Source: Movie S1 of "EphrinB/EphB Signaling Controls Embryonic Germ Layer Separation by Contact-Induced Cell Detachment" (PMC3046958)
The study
The authors use Xenopus (frog) gastrula tissue to ask how ectoderm and mesoderm stay separate where they touch. They place explants on dissected ectodermal blastocoel roofs (BCR), film the reconstituted boundary live, and test what ephrinB/EphB signalling and the GTPases RhoA and Rac do there.

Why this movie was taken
It is part of the basic description of cell contacts in unmanipulated tissue, and is the wild-type mesoderm-on-BCR case. The mesoderm explant expresses membrane YFP (shown yellow) and the BCR expresses membrane GFP (shown green), so both colours outline cells and tell the two tissues apart. Single-panel live confocal time lapse with a 40x oil objective; the matching figure gives 1 min between frames. No clock or scale bar is visible in the frames supplied. The file opens with a text card, which is not data. According to the caption, an asterisk marks a gap inside the mesoderm explant.

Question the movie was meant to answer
How do cell contacts behave over time at the mesoderm-ectoderm boundary, and how do they behave within each tissue?

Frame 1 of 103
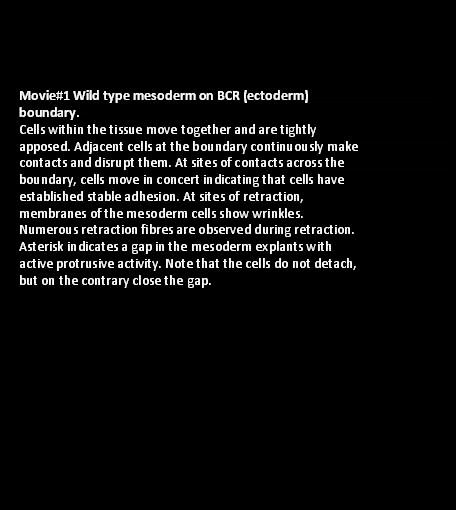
The system is the boundary between mesoderm and ectoderm in the Xenopus gastrula, rebuilt by laying a mesoderm explant on a dissected blastocoel roof. In the embryo, involuted mesoderm migrates across the inner face of this roof, gripping it for traction yet never mixing with it. Cells in both tissues adhere through cadherins, linked to a contractile actomyosin cortex, so adhesion alone does not obviously explain why the two populations stay apart. Eph receptors on one cell bind membrane-anchored ephrins on its neighbour, so this signal can act only where cells touch; in other systems it triggers local contraction and retraction, often through RhoA, while Rac commonly drives protrusion. The wild-type pairing asks whether contacts across the boundary are simply weak, or form and are then actively broken, and how they compare with contacts inside each tissue. Membrane YFP marks mesoderm and membrane GFP marks ectoderm, so every contact can be assigned to its tissues.

No cells are visible yet: this frame is only the authors' text card. Its claims of repeated attachment and detachment, wrinkled mesoderm membranes, retraction fibres and a closing gap within the mesoderm are their interpretation, to be tested against the coming frames.

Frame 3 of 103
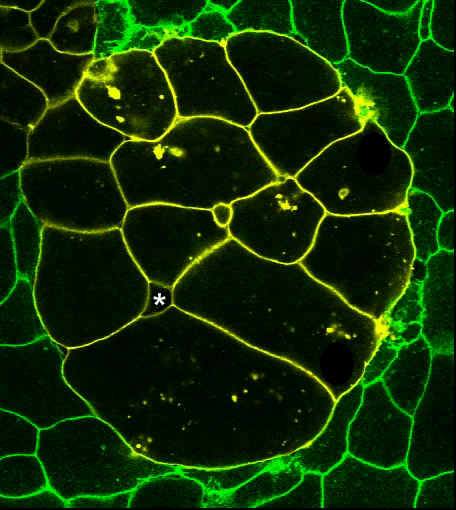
The two tissues meet as separate, internally cohesive populations, with no cells visibly intermixed in this optical plane. Mesoderm cells press together along mostly smooth, continuous membranes that meet snugly at corners shared by three or so cells, as expected where cadherin adhesion lets neighbours spread their contacts against cortical tension. The marked gap, where three or four mesoderm cells meet, is a local exception: its interior is darker than the cytoplasm around it, as a fluid-filled space would be. A small bright-walled ring at another mesoderm junction is not dark inside, so it is more likely a cell process cut across than a second gap. Ectoderm cells away from the border are similarly close-packed.

The border itself is uneven. The mesoderm edge is largely smooth and bulges outward, which suggests tension along the interface, but at several spots, often where two mesoderm cells meet the ectoderm, both membrane markers pile up in tangled patches and the ectoderm membrane looks ruffled. These are probably protrusions or folded membrane where cells touch or have recently pulled apart. One time point cannot distinguish attachment from retraction, nor show whether ephrin–Eph signalling is acting there.

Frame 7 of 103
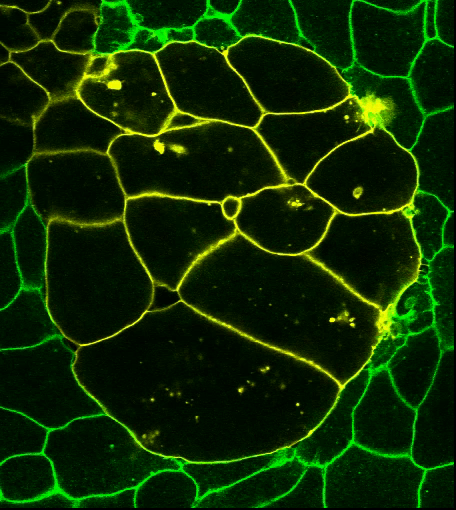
Over these three or so minutes (the first two data frames show the same moment) the border remodels far more than the contacts inside either tissue. Where two mesoderm cells meet the ectoderm, a YFP-marked patch spreads into a spiky fan over the neighbouring ectoderm cell. This is probably a mesoderm protrusion, likely actin-driven, so the mesoderm is actively reaching across the border. Bright YFP puncta already lie inside the mesoderm cell behind it.

Farther along, short YFP-marked spikes on the mesoderm margin lengthen into strands that span a small dark space between the tissues. That space was already open and its clear area shrinks while the strands grow, so they look more like fine protrusions reaching across than retraction fibres left by a withdrawing cell, although earlier tethers coming into focus cannot be excluded. The adjacent ectoderm membrane curls and refolds, while its ruffles at other spots along the border smooth out.

Most mesoderm–mesoderm contacts persist. The marked gap changes shape without closing, and a small membrane-bounded triangle appears at another mesoderm junction; its interior is not dark like the gap, so it is probably a cell tip entering the optical plane. Attachment followed by detachment at one site is not yet shown.

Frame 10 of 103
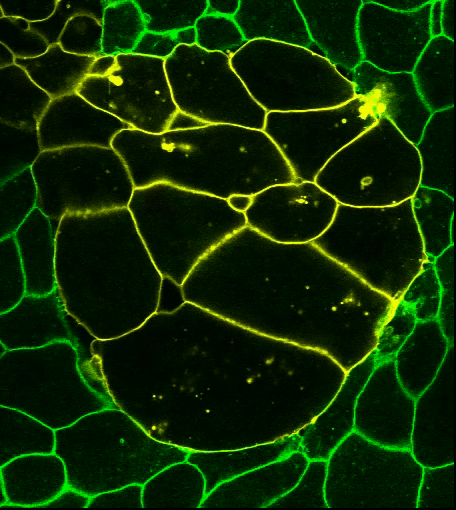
The mesoderm is now detaching from the ectoderm at one site: this is the first cleft seen widening. Beside the junction of two mesoderm cells, on the flank opposite the strand-spanned space, a small gap enlarges within about a minute and then lengthens along the border over the next two. The mesoderm membrane facing it becomes crinkled, as expected if tension is lost when adhesion gives way, and a thin-walled YFP-marked lobe pushes into the cleft, probably a bleb or new protrusion. Local cortical contraction could drive this, with ephrin–Eph signalling a candidate trigger, though a slight change in focal depth could exaggerate the opening.

At the strand-spanned space the opposite happens: the strands shorten and the membranes come together until the space is almost gone, so contact is being gained there while it is lost across the explant. The mesoderm fan becomes more compact and clumped, suggesting partial retraction, while the ectoderm's curled membrane keeps refolding.

Contacts within each tissue hold; the marked mesoderm gap only changes shape.

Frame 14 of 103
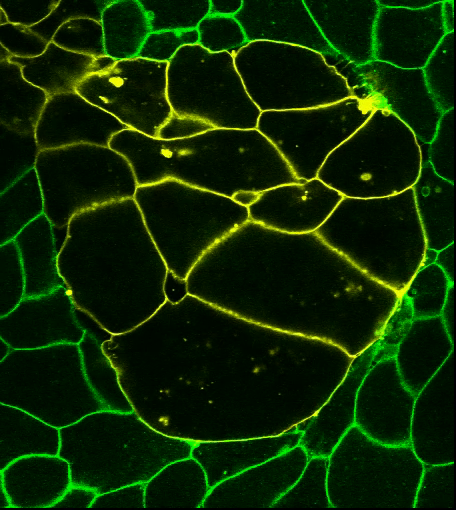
The mesoderm is now pulling away from the ectoderm at several sites. Beside the mesoderm fan, a narrow slit widens over about four minutes while thin strands stay stretched across it, so here retraction fibres form as a gap opens. The mesoderm membrane facing it goes from smooth to crinkled, consistent with loss of tension as adhesion gives way, and the fan condenses into a dense knot, probably a remaining anchorage. A smaller gap appears on its other flank.

At the earlier cleft, the mesoderm cell draws farther back and its thin-walled lobe shrinks, which favours a short-lived bleb or protrusion. Elsewhere the border resettles: a GFP-rich ectoderm clump disperses and the YFP patch beside it thins. Detachment is thus local, perhaps triggered by Eph signalling and contraction, neither of which is measured here.

Within the mesoderm, a rounded membrane lobe briefly pushes into the marked gap, which ends narrower; surrounding contacts hold.

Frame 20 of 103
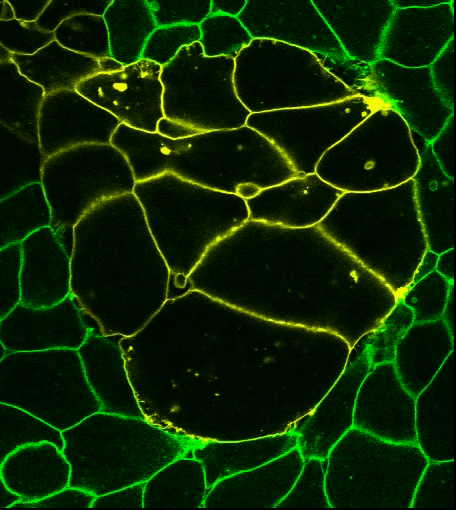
The mesoderm is now wrinkling along much more of the border, and not only beside open clefts. The margin of its largest cell draws inward over about six minutes, going from mostly smooth to beaded and folded. The ectoderm beside it follows closely, and a GFP-rich ruffle builds up at a nearby ectoderm junction. This fits surface slackening as the cell retracts, perhaps after local contraction. Similar folds appear on mesoderm cells at the opposite margin.

At the fan site, the dense knot stays attached while strands still span the adjacent slit, so anchorage and separation coexist within a cell's width. YFP puncta brighten again inside the mesoderm cell behind the knot, where similar puncta were present while the fan was spreading and had then dimmed. They may be membrane internalised from the contact; ephrin–Eph complexes are endocytosed in other systems, but puncta that move in and out of the plane, or folds, would look the same.

Fine GFP strands, probably ectodermal tethers, now appear at the opposite flank. Mesoderm–mesoderm contacts persist. A rounded lobe enters the marked gap, leaves it and enters again within about four minutes, suggesting repeated probing by its cells while the gap slowly narrows.

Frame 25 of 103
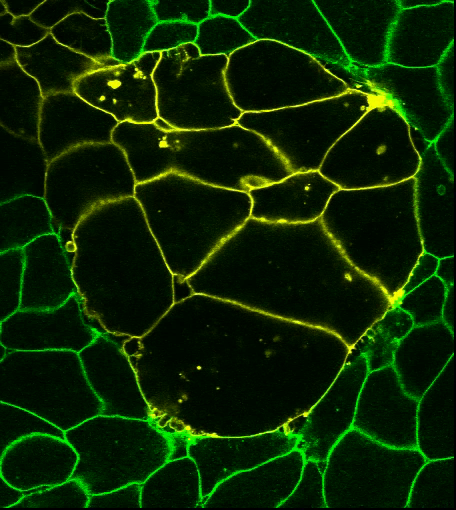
The mesoderm is now folding its border membrane more deeply while one open stretch closes again. Over about five minutes the largest cell's fine wrinkles swell into scalloped loops, and a border loop also lifts off near a second ectoderm junction. Small lobes gather where it meets its neighbour at the ectoderm, and that neighbour's margin crinkles and gains a rounded bleb-like profile. Farther along the same flank, a small YFP-walled ring appears within about two minutes in the space between a mesoderm cell and the ectoderm, probably a process seen in cross-section. Excess membrane left by cortical contraction, blebbing or early internalisation could each explain the folding.

Beside the fan site, the slit that opened earlier narrows as the membranes come back together, though the knot persists and the gap on the knot's other flank stays open. This is the clearest evidence so far of detachment and reattachment at one site, so adhesion across the border is probably renewed as well as broken.

Within the mesoderm, contacts hold. The lobe leaves the marked gap, which reopens and then narrows again, while the membrane-bounded triangle at another junction shrinks to a sliver, probably a cell tip leaving the optical plane.

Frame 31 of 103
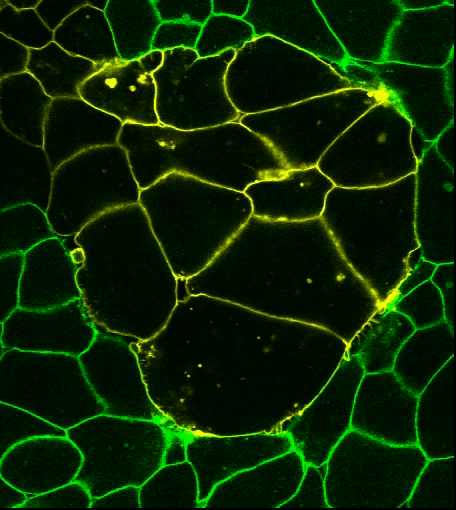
The mesoderm is now peeling from the ectoderm at a fresh site while keeping a firm hold close by. Next to an ectoderm junction, the mesoderm membrane lifts away within a minute or two, and the cleft then widens and lengthens over about four more as that membrane kinks. A dense, YFP-rich anchorage between two mesoderm cells and the ectoderm persists a short distance away. On its other side, a comb of mainly YFP-marked strands spans a narrow gap and grows more distinct and slanted, probably retraction fibres under load. The slit beside the original fan's knot, open since the earlier detachment, persists, and a ring of GFP-marked ectoderm membrane pushes into it late, so some separations last well over ten minutes.

Elsewhere the largest cell's scalloped loops flatten, so its folding is reversible, which favours transient slack or blebbing over wholesale internalisation.

Within the mesoderm, cells still probe one another: an oval lobe at one junction flattens into a spiky, sheet-like protrusion. The marked gap narrows without sealing, and surrounding contacts hold, so detachment remains a feature of the tissue border.

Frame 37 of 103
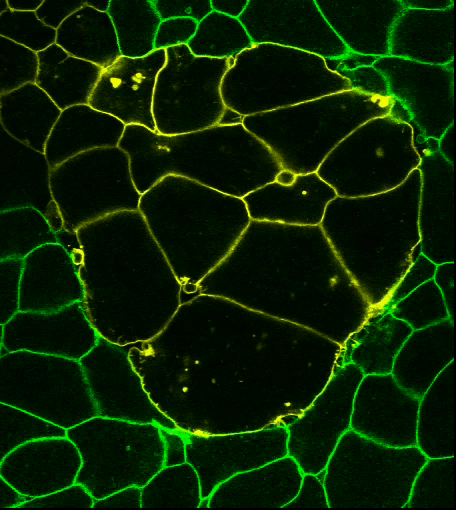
The mesoderm now retracts along a previously smooth stretch, while a nearby cleft closes. Where one mesoderm cell faces the long-lived slit beside the knot, its border membrane buckles and draws inward within about three minutes, and GFP-marked ectoderm loops fill the space it leaves. The bright YFP cluster at the adjoining mesoderm tip persists, so one cell probably contracts while its neighbour still holds on. The newest cleft narrows as its kinked membrane settles back toward the ectoderm, a second case of reversible separation.

At the same slit, a YFP-rich spot appears on the ectoderm side beside ring-shaped GFP membrane. It may be a protrusion tip, a torn tether or mesoderm membrane taken up by ectoderm; ephrin–Eph complexes can be trans-endocytosed elsewhere, but nothing here identifies them.

Within the mesoderm, the spiky sheet rounds into a smooth ring and a lobe enters the marked gap. At another junction, between two mesoderm cells near the border, a small triangular profile opens and enlarges. Its interior is not dark like the marked gap, so it is probably a mesoderm cell coming up between its neighbours rather than a break in their contact; surrounding contacts hold.

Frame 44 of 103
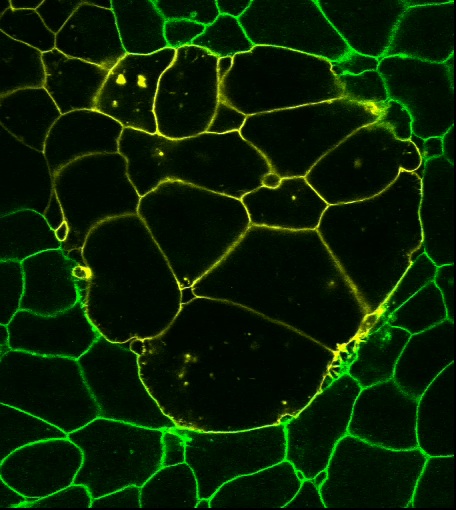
The mesoderm is now blebbing where it had just retracted. The buckled membrane beside the ectoderm bulges briefly, turns ragged again, then swells within about two minutes into a smooth, rounded lobe, while an ectoderm lobe pushes in beside it. That speed and shape suggest pressure-driven expansion where membrane loses cortical support, although isolated Xenopus mesoderm cells are reported not to bleb (PMC5537356), so something at this border probably promotes it. Fine YFP-marked threads already point inward before the lobe rounds up, so they do not simply follow its collapse.

At the comb, the largest cell draws away and a ladder of mainly YFP-marked strands lengthens across the wider gap. These are probably retraction fibres still carrying load; the neighbouring dense anchorage opens into a loop. At the opposite margin, a mesoderm cell's corner rounds up and withdraws, while the YFP ring that formed there earlier stays at the border.

The YFP spot on the ectoderm side lasts more than ten minutes and fades only in the last one, which favours a protrusion tip or tether, though it could have left focus.

Within the mesoderm, the marked gap barely changes. Near the border, the triangular profile enlarges several-fold and a second one opens above it, as if one cell were rising between two neighbours; other contacts hold.

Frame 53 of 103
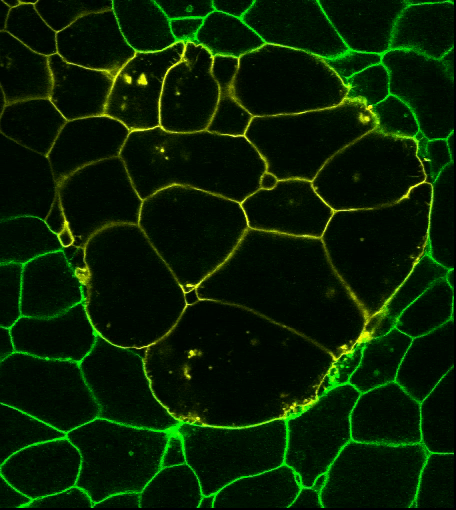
The mesoderm is now regaining contact where it had blebbed. The lobe keeps its rounded outline for about three minutes, spreads into a broad front, dents inward for a minute or two, and broadens again against the ectoderm, so it was absorbed rather than pinched off. Short YFP-marked stubs reach the ectoderm at the place where the bright spot had been. Fine YFP-marked threads point inward from this margin and also from its mesoderm neighbour, which has not blebbed. In other cells, tubular invaginations form as blebs expand and fade as they retract, mostly without endocytosis (PMC13213987), and here too a membrane reserve or folded surplus is more likely than uptake.

At the comb, much of the ladder gives way to puncta and the space fills with tangled GFP-rich membrane, suggesting tethers are lost as ectoderm ruffles move in. YFP puncta also gather just inside the largest cell's border, and the cluster at the mesoderm tip tightens into a bright ring. Both fit membrane uptake at the border, but folds seen in section could look alike.

Within the mesoderm, the marked gap persists. The two profiles near the border widen toward each other and the contact between them blurs, as expected if one mesoderm cell is rising into the plane and parting its neighbours. A small pocket where two mesoderm cells meet the ectoderm closes.

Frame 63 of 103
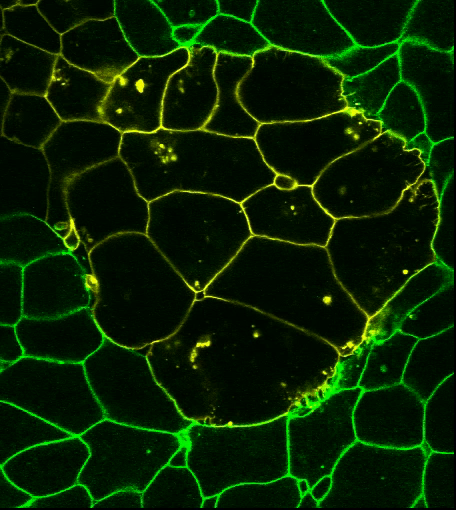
The mesoderm is now drawing in a fresh stretch of border while its surplus membrane persists elsewhere. At the mesoderm tip, the bright YFP ring disperses within about three minutes. The adjoining cell's smooth margin then buckles over about two more and ends jagged, while GFP-rich ectoderm follows it. YFP puncta gather behind the same tip, consistent with membrane uptake, but every membrane becomes brighter and crisper in the last frame, probably from refocusing, so how much they and the folds have grown is uncertain.

The cell that had blebbed keeps a broad, slightly uneven front that crinkles at the end. Inward threads persist in it and in its neighbour, so they are a standing feature of these border cells and not tied to one bleb. At the comb, a ladder of strands becomes distinct again a little farther along the largest cell, and this begins before the refocusing, so adhesion there probably persists or is renewed.

Within the mesoderm, the marked gap shrinks from a small opening to a tiny ring, continuing a decline that has run for most of the movie. Near the border, the two profiles between neighbouring mesoderm cells join within about three minutes into one broad cell, which then widens, so the neighbours lost contact because a cell of their own tissue came between them in this plane, not because adhesion failed and left a space.

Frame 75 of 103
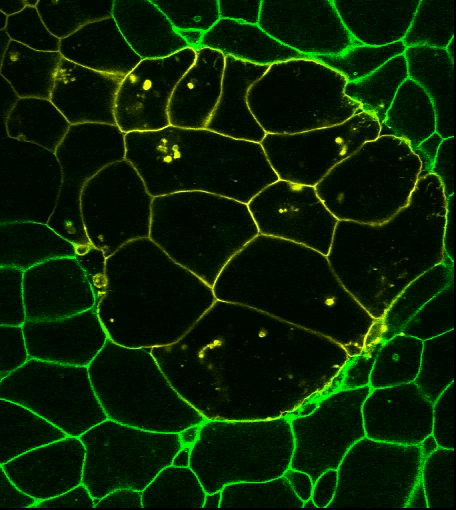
The mesoderm now closes its marked gap while its border keeps cycling. The gap, down to a tiny ring, collapses over about eight minutes into a plain meeting point of four cells. Surrounding contacts stay smooth, so the cells probably zip together by cadherin adhesion, though closure above or below this plane is untested. At another junction, a bright-walled oval flattens into a YFP patch. Its interior was never dark like the marked gap, even when the two were of similar size, so it was probably a small cell process being squeezed or withdrawn between neighbours, not a second gap sealing.

At the border, the cell that blebbed earlier swells into a rounded lobe and absorbs it at least three times, roughly every three to four minutes. This strengthens the case for recurrent cortical weakening and repair. At the neighbouring tip, the dense YFP cluster disperses and YFP puncta appear among GFP-rich ectoderm membrane, probably torn tethers or folds. At the comb, the ladder of strands flattens as the largest cell's margin smooths and settles closer to the ectoderm, another likely reattachment, although loops of GFP-rich membrane still lie between them.

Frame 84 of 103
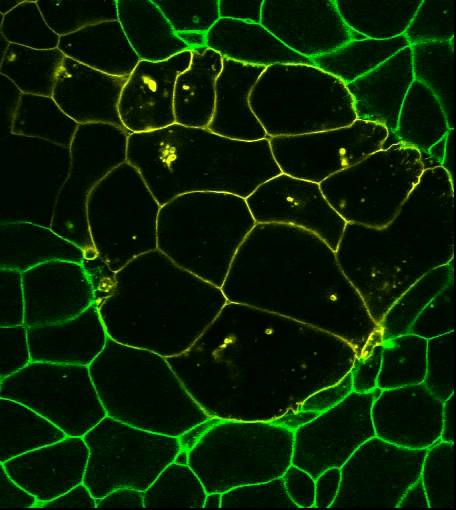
The mesoderm is still blebbing and folding surplus membrane at its border. In the cell that had just absorbed its lobe, another rounded front forms almost at once, and the few YFP-marked threads beneath it become numerous and longer within about two minutes as the margin scallops, then persist as the front flattens. They could be membrane folded in as the cortex reforms or a reserve for the next bleb, although endocytic invaginations are also possible. Its wedge-shaped neighbour replaces a clumped border contact with a rounded lobe, later threaded too, so the cycle is probably shared.

The adjoining mesoderm cell's jagged margin ends smooth and close to the ectoderm, probably reattached. At the comb, tangled GFP-rich loops resolve late into a clean ectoderm profile beside the largest cell, yet the nearby anchorage holds. On the opposite flank the mesoderm edges away, leaving its YFP rings near the ectoderm.

Within the mesoderm, the closed gap stays closed and its meeting point extends into a short new junction, so two cells that had faced each other across the gap now touch directly. The separate bright patch fades into a plain junction within about six minutes, probably as the process between those neighbours finishes withdrawing; the other contacts hold.

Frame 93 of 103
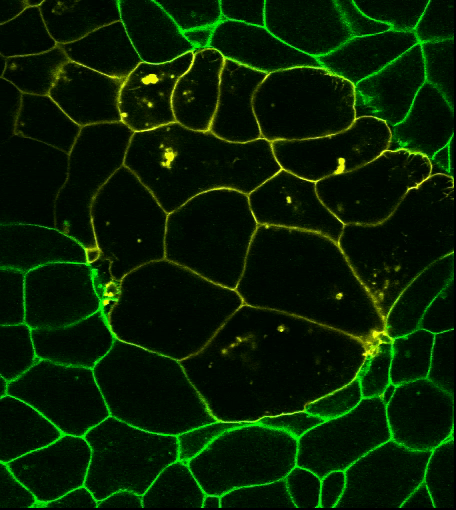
The mesoderm is still cycling through slackening and recovery, and another border cell has joined in. The cell that blebs repeatedly swells a rounded lobe again by about mid-interval, absorbs it within a minute or two, and ends as a broad front with YFP-marked threads beneath. The adjoining cell, which had settled smoothly, now rounds up at its corner. Similar threads lie just inside it, while fine GFP-marked strands fan from the facing ectoderm, probably tethers or folds left as the surfaces part. Threads again accompany a rounded front, which fits folded membrane, either surplus or reserve, beneath a changing cortex, though endocytosis remains possible.

Along the largest cell, the remaining crinkle flattens within about three minutes as its margin rests against the ectoderm, with only small kinks later. Its anchorage condenses from a ladder into a dense YFP knot. On the opposite flank the mesoderm retreats slightly farther, leaving YFP rings and folds at the ectoderm.

Contacts within the mesoderm hold, and its closed gap has not visibly reopened.

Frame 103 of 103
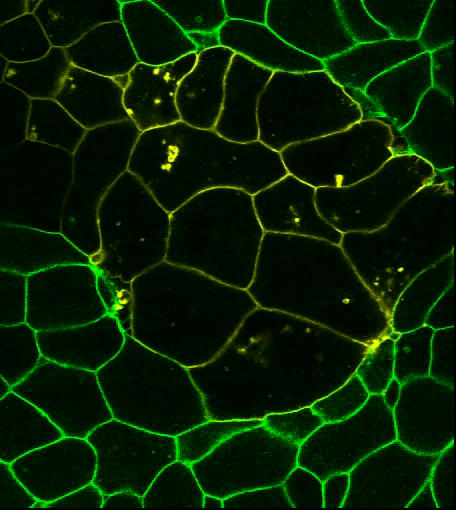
The mesoderm ends the movie still cycling between slackening and recovery at its border. The cell last seen rounded at its corner crumples inward over about seven or eight minutes, its inward threads giving way to jagged folds. Its margin then pulls straight within about two minutes, perhaps as cortical tension returns, while GFP-rich ectoderm ruffles fill the space alongside. Its wedge-shaped neighbour keeps a rounded front, then separates late, leaving a small cleft with YFP-bright membrane still attached at one end.

On the opposite flank the mesoderm retreats farther, trailing fine strands and leaving YFP rings by the ectoderm. The largest cell's margin flattens against the ectoderm and its dense knot holds.

Most mesoderm contacts persist, although a small triangular pocket appears at one junction. Overall, the tissues do adhere across the border, but those contacts are repeatedly broken and remade. Local contraction triggered by ephrin–Eph signalling could explain this, but the movie measures neither.

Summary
Mesoderm and ectoderm stay separate here while continually touching. Over about 100 minutes (1 min per frame), mesoderm cells reach across the border, grip the ectoderm and pull away, leaving strands that look like retraction fibres. Their slackened membranes wrinkle, then often smooth as contact returns. Clefts widened in frames 7–14. One was closing by frame 25, another opened by 31 and narrowed by 37, and one beside the original fan stayed open from about 14 into the 30s. From about frame 40, border cells near that fan repeatedly swelled into bleb-like lobes and reabsorbed them, about every three to four minutes in frames 64–74. The largest cell was ragged and strand-tethered around frame 63 but lay flat against the ectoderm at the end, while the opposite flank had retreated. Within the mesoderm, most contacts held, and the marked gap shrank from about frame 10 and closed by about 71. No cells visibly intermixed in this plane. Cadherin adhesion interrupted by local contraction, perhaps triggered by ephrin–Eph signalling, could explain this, but neither was measured. In dissociated Xenopus cells, ectoderm–mesoderm contacts cycle similarly, and a myosin inhibitor or extra cadherin reduces detachment (PMC4172438).

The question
The movie answers the descriptive question clearly for this one example. Contacts across the border form, break and re-form: detachment appears in frames 7–14, reattachment by frame 25, and another cycle in frames 31–37. Neighbouring stretches were often in different states, so the border does not behave as uniformly non-adhesive. Contacts within each tissue mostly stay smooth and continuous. The marked mesoderm gap, dark inside like a fluid space, is repeatedly probed by a lobe, shrinks and closes, and two cells that faced each other across it then share a new junction (frames 14–71; still closed at 103). Other mesoderm profiles that looked like gaps were not dark inside and were probably cell tips or processes. One contact between mesoderm neighbours was lost by about frame 56, when a cell appeared between them in this plane. The movie does not show what triggers detachment, and a single plane cannot exclude contact above or below. Membranes sharpen abruptly at frame 63, so comparisons of fine detail across it are unsafe.

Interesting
1. Some border cells bleb repeatedly, and inward YFP-marked threads lie beneath the front before, during and after lobes, also in a neighbour with no lobe (from about frame 41). They could be a membrane reserve or folded surplus. Isolated Xenopus mesoderm cells are reported not to bleb (PMC5537356), so contact with ectoderm may promote it. I am fairly confident of the cycle, less so of its cause. Imaging actin, myosin and an extracellular dye, with myosin inhibition, would separate cortical repair from endocytosis.

2. A YFP ring appears at the border around frame 25, well before that flank retreats, and remains to the end; a second joins it by about 44. Their early start favours long-lived mesoderm processes over membrane torn off in retreat. YFP puncta also gather inside border cells, possibly internalised contact membrane. Confidence is low, because folds or tips crossing the plane look similar. Z-stacks with tagged EphB and ephrinB, endosome markers and dynamin inhibition would test this.

3. Dense anchorages persist where two mesoderm cells meet ectoderm, while adjacent membrane detaches (frames 14–20, 31, 103). These junctions may concentrate cadherin or resist the repulsive signal. Confidence is moderate for the location and low for the mechanism. Tagged C-cadherin, laser ablation of anchorages and mapping of ephrin–Eph activity could test it.

